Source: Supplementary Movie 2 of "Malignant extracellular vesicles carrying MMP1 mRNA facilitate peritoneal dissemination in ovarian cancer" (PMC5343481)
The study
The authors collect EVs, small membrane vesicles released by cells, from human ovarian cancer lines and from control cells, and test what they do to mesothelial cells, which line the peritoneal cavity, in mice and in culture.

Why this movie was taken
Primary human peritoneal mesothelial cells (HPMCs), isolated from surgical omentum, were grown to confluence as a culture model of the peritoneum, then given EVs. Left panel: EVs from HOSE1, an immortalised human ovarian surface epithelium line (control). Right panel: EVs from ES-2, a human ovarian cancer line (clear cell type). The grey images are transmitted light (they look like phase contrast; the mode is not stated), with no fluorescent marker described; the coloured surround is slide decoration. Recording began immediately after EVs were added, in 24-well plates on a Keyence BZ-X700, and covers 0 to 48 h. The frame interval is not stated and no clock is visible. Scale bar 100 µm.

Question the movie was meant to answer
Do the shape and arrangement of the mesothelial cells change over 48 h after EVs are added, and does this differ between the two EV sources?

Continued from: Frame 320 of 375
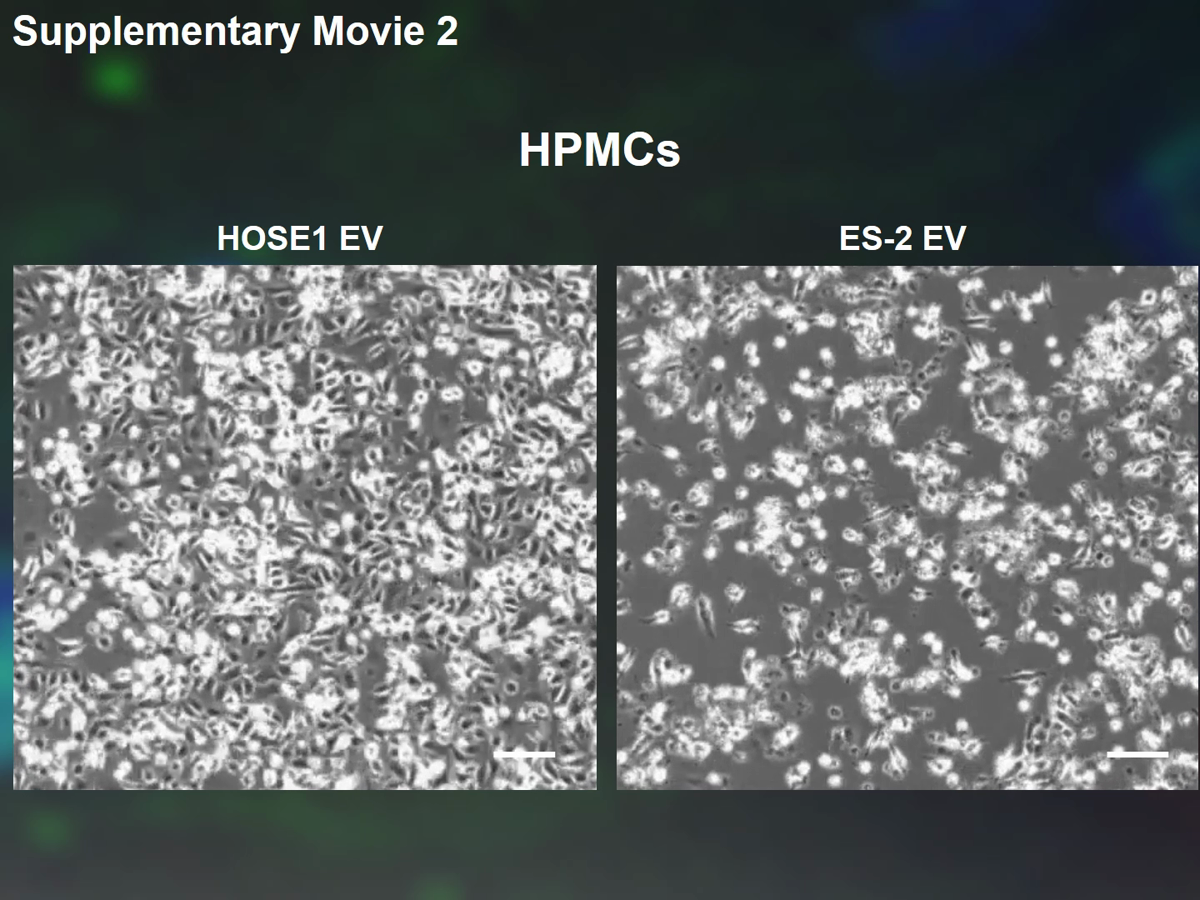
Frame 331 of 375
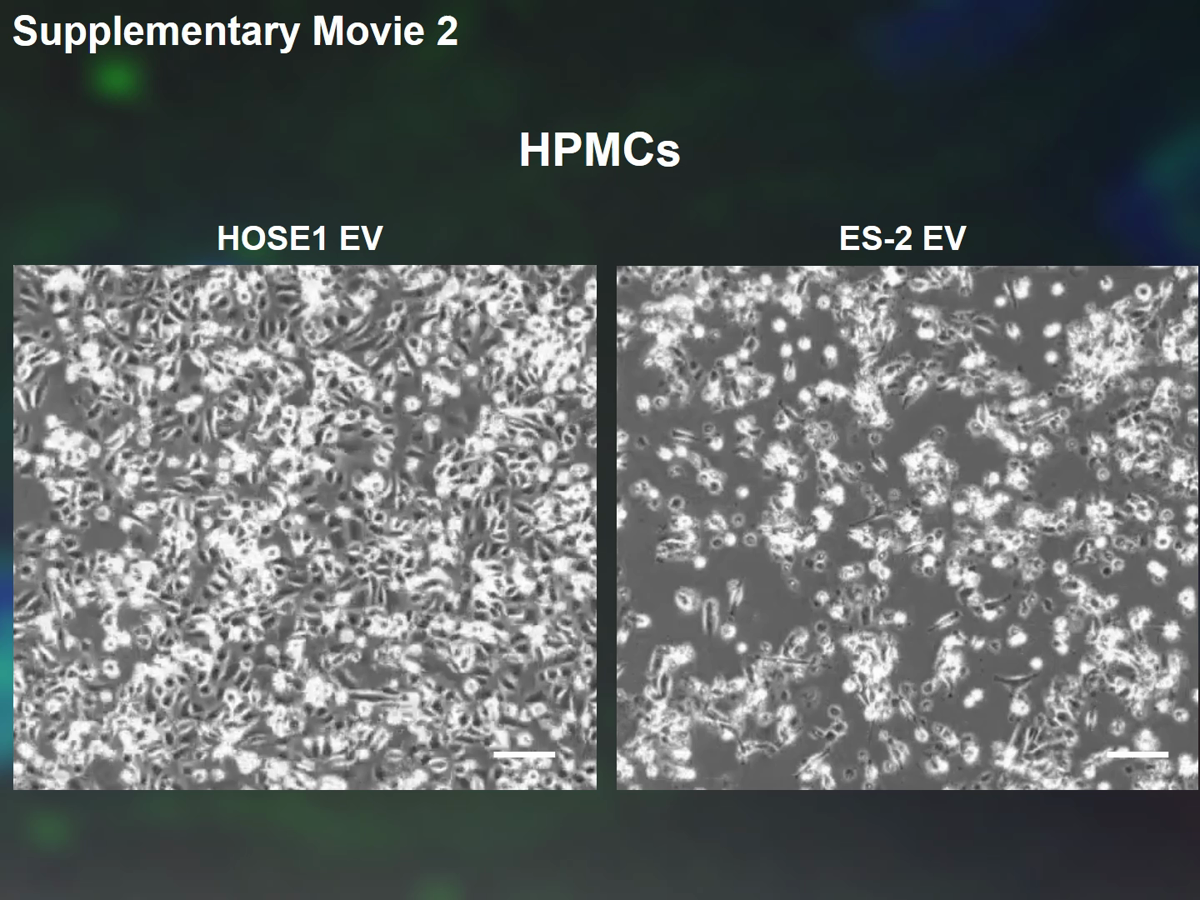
The HOSE1-EV mesothelial cells are refilling openings that the ES-2-EV cells leave unclosed. Along the left side of the HOSE1-EV well, cells reoccupy much of the smooth area, most clearly in the lower patch, and elongated cells appear among polygonal neighbours, as expected if some polarise and crawl or re-spread into space. The last note's excess of opening over refilling was therefore temporary, although some patches remain.

In the ES-2-EV well, the clump left of centre first gains rounded cells, then loosens, while others gather into a compact cluster near the centre and an irregular strand in the lower left. Contacts are thus still being made, but they turn over or pull cells together rather than flattening them into a sheet. The upright spindle in the lower-left gap stays put and a second upright cell lies beside it by the end, so some adhesion and polarity survive. The persistent round cells may be weakly attached or dying.

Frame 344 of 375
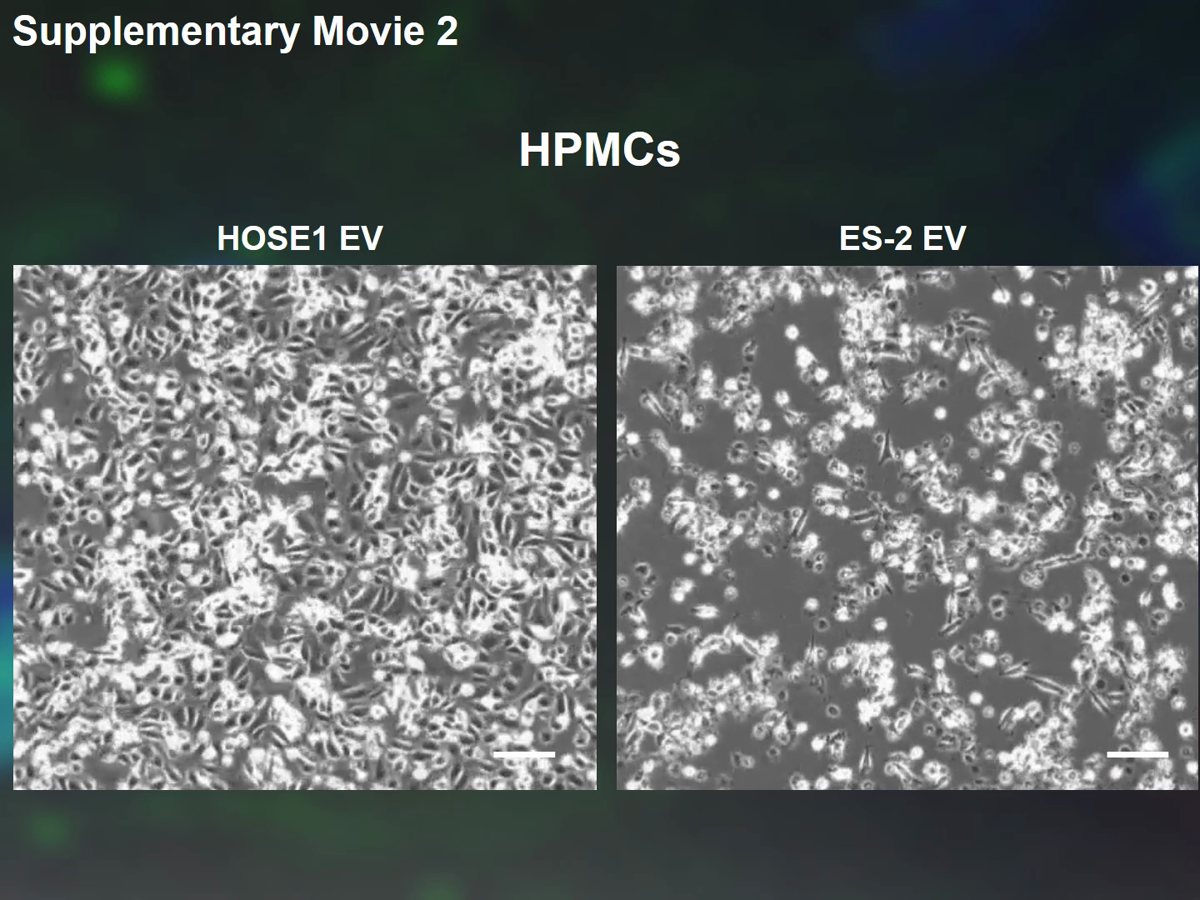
The ES-2-EV mesothelial cells are still swapping one set of attachments for another, and the sheet stays open. Of the two upright cells in the lower-left gap, the older spindle has kept its place and shape for about 11 h, through many rearrangements around it, so its adhesion was durable. Rounded cells then gather against it, and within about an hour and a half it shortens and can no longer be told apart within a small clump; contact with rounded neighbours may have tipped it into retraction, but crawling or death could look alike. The gap then widens toward the centre with few cells left inside. Meanwhile, a branched cell in the lower-right gap draws out into a slim spindle, and a longer, tilted chain later spans the same area. A dark, tapered cell appears above the centre and holds its place, and a thin strand links clumps at the right late on. Such shapes need working adhesions and cytoskeletal tension, so many cells are probably alive, although the persistent round ones remain ambiguous. The compact central cluster loosens, again suggesting weak contacts.

In the HOSE1-EV well, bright clusters regroup left of centre and small smooth patches persist along the left side, but most cells stay spread and touching, so local movement does not break up the layer.

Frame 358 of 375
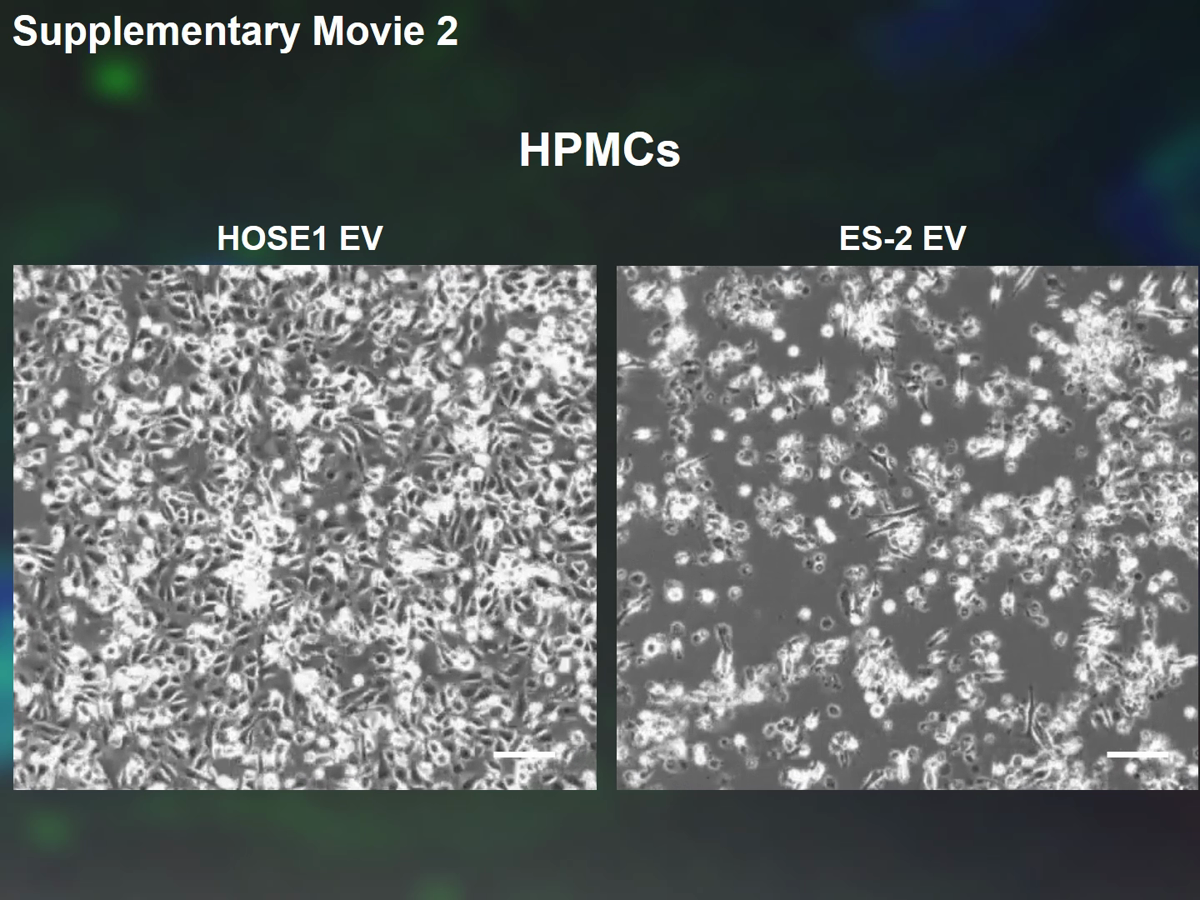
The ES-2-EV mesothelial cells still spread and polarise one by one, but these local grips do not add up to a sheet. The dark, tapered cell above the centre stays in place and becomes more branched, and below it slim processes lengthen into a small fan from the edge of a clump. Such sustained shapes need adhesions and a working cytoskeleton, so these cells are probably alive. Elsewhere attachment is briefer: the tilted chain toward the right is lost, a thin upright process in the lower-left gap comes and goes, and an upright spindle appears late in the lower-right gap. Cells also gather into a broad, loose band right of centre without flattening together, while many round cells of unknown viability remain.

The HOSE1-EV cells largely refill the lower-left smooth patch as a bright cluster tightens left of centre. Another thin area near the upper centre still holds flat cells beside elongated neighbours, so the layer redistributes without visibly breaking.

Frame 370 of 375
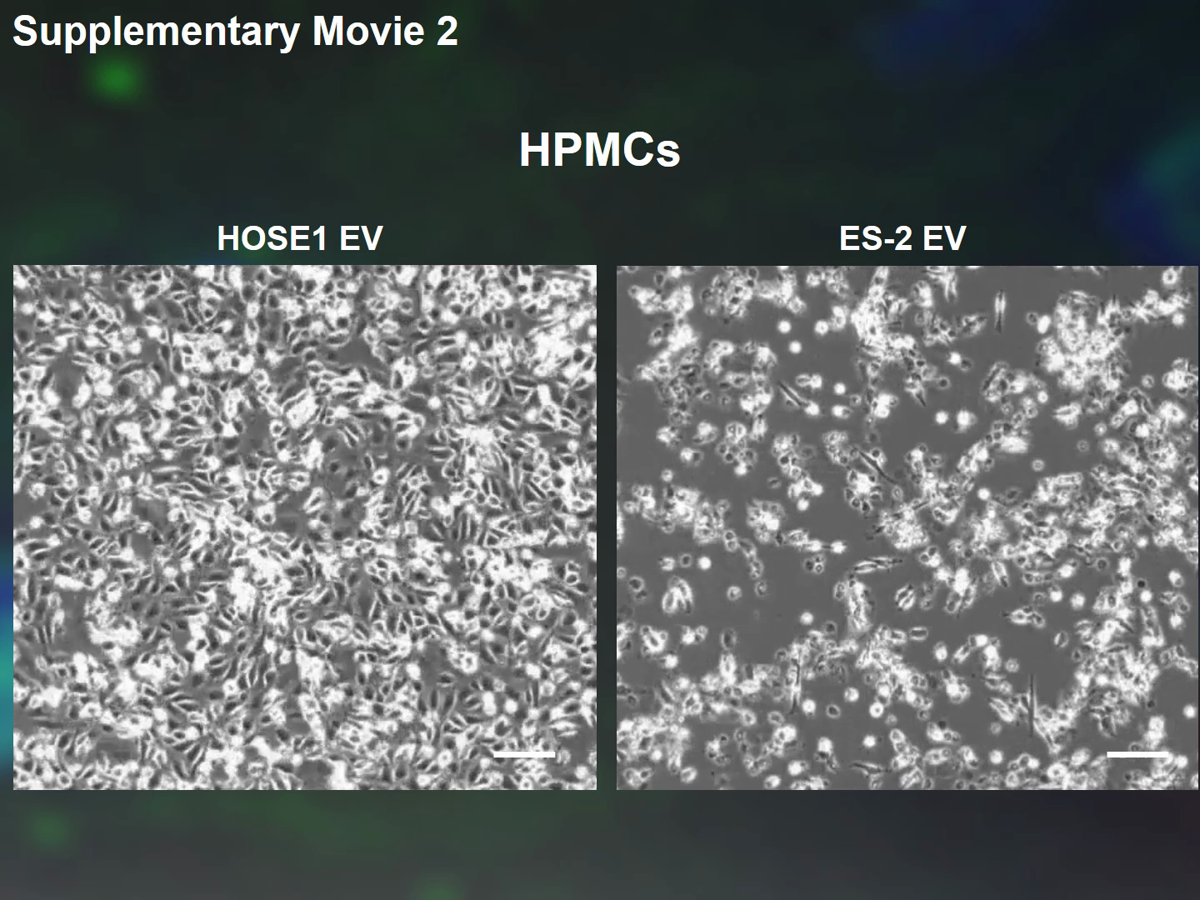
The ES-2-EV mesothelial cells end much as they have behaved since the sheet broke: individuals can grip and polarise, but they do not re-form a layer. The fan at the clump edge sharpens briefly and is then lost, so the last note gave it too much weight as a sustained attachment. The tapered cell above the centre remains, though less branched, and the upright spindle in the lower-right gap narrows but holds. New slim cells, some paired, appear in other gaps, while the band right of centre becomes denser without flattening. Adhesion and tension thus probably still work in many cells, with viability of the round ones unresolved.

The HOSE1-EV cluster left of centre stays compact at first, then loosens late into a band among spread, elongated neighbours. Flat cells still occupy the thin area near the upper centre, so this layer remains largely continuous. The late difference fits a stronger ES-2-EV effect, but replicates and molecular tests must establish cause.

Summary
Mesothelial cells form a barrier sheet by balancing contractile tension against grip on neighbours and substrate. EVs could shift that balance by altering signalling, gene expression or survival, but neither uptake nor molecules are visible here. Both sheets begin continuous. The opening image is held through frame 156; 73 different images then span the 48 h, so each step is about 40 min if evenly spaced.

By frame 168 (3 h) both cultures rearrange; by 192 (9 h) both cluster to the same degree. From 9–10 h they part: by frame 207 (12 h) ES-2-EV cells round and retract across the field, and smooth gaps grow from about 4% of the field to 10%, then 25% at frame 262 (23 h) and 38% at the end, nearly level over the last 4 h. Some ES-2-EV cells still elongate and grip, one in place for about 11 h, but the sheet never closes. HOSE1-EV smooth patches never exceed about 7% and end near 3%. That layer is not unchanged, however: its thick, bright cells spread from about 6% of the field to 22% by frame 320 (37 h), then level off.

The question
Yes, in these two fields: mesothelial shape and arrangement change after either EV addition, and the loss of cover is far greater with ES-2 EVs. The ES-2-EV sheet becomes clumps, round cells and isolated spindles separated by wide gaps, whereas the HOSE1-EV cells cluster and elongate but mostly keep covering the field. Frame 1 shows similar starts; frame 192 shows wells still alike; frames 207, 262 and 370 show the divergence.

The movie answers the descriptive question clearly but the causal one only partly. It shows one field per well, with no EV-free control, replicates or stated dose, and it cannot separate death, detachment and mesenchymal change. The companion movie, of sparse MeT-5A mesothelial cells, agrees in direction: many cells given ES-2 EVs become tapered spindles, while those given HOSE1 EVs mostly stay in broad, flat groups.

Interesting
First, ES-2-EV cells can elongate in gaps without rebuilding a sheet (frames 283–370). Cell polarity may be uncoupled from cohesion, perhaps through a mesenchymal shift. The shapes are clear; the mechanism is a guess, though other ovarian cancer EVs made MeT-5A cells spindle-like with less E-cadherin and ZO-1 (PMC7968157). Stain for cadherins, ZO-1, vimentin and paxillin, and inhibit ROCK or myosin.

Second, ES-2-EV rounding is scattered across the field while nearby cells stay flat (frame 207). Cells may differ in EV uptake or sensitivity, and some may be dying; colorectal cancer EVs raised apoptosis in mesothelial cells in one study (PMC8161093). Yet about a third of isolated round cells stay within 10 µm over 40 min, so many are probably still held. I am moderately sure of the unevenness, but not of its cause. Image labelled EVs with caspase and membrane-integrity reporters, test caspase inhibition, and replate the round cells.

Third, HOSE1-EV cells become brighter and more piled, mostly between about 26 and 34 h. Crowding, ageing medium, a general EV effect or a focus shift could contribute. I am fairly sure of the change, unsure of its meaning. Compare EV-free and EV-depleted controls, refreshed medium and matched EV doses, with focus tracking.

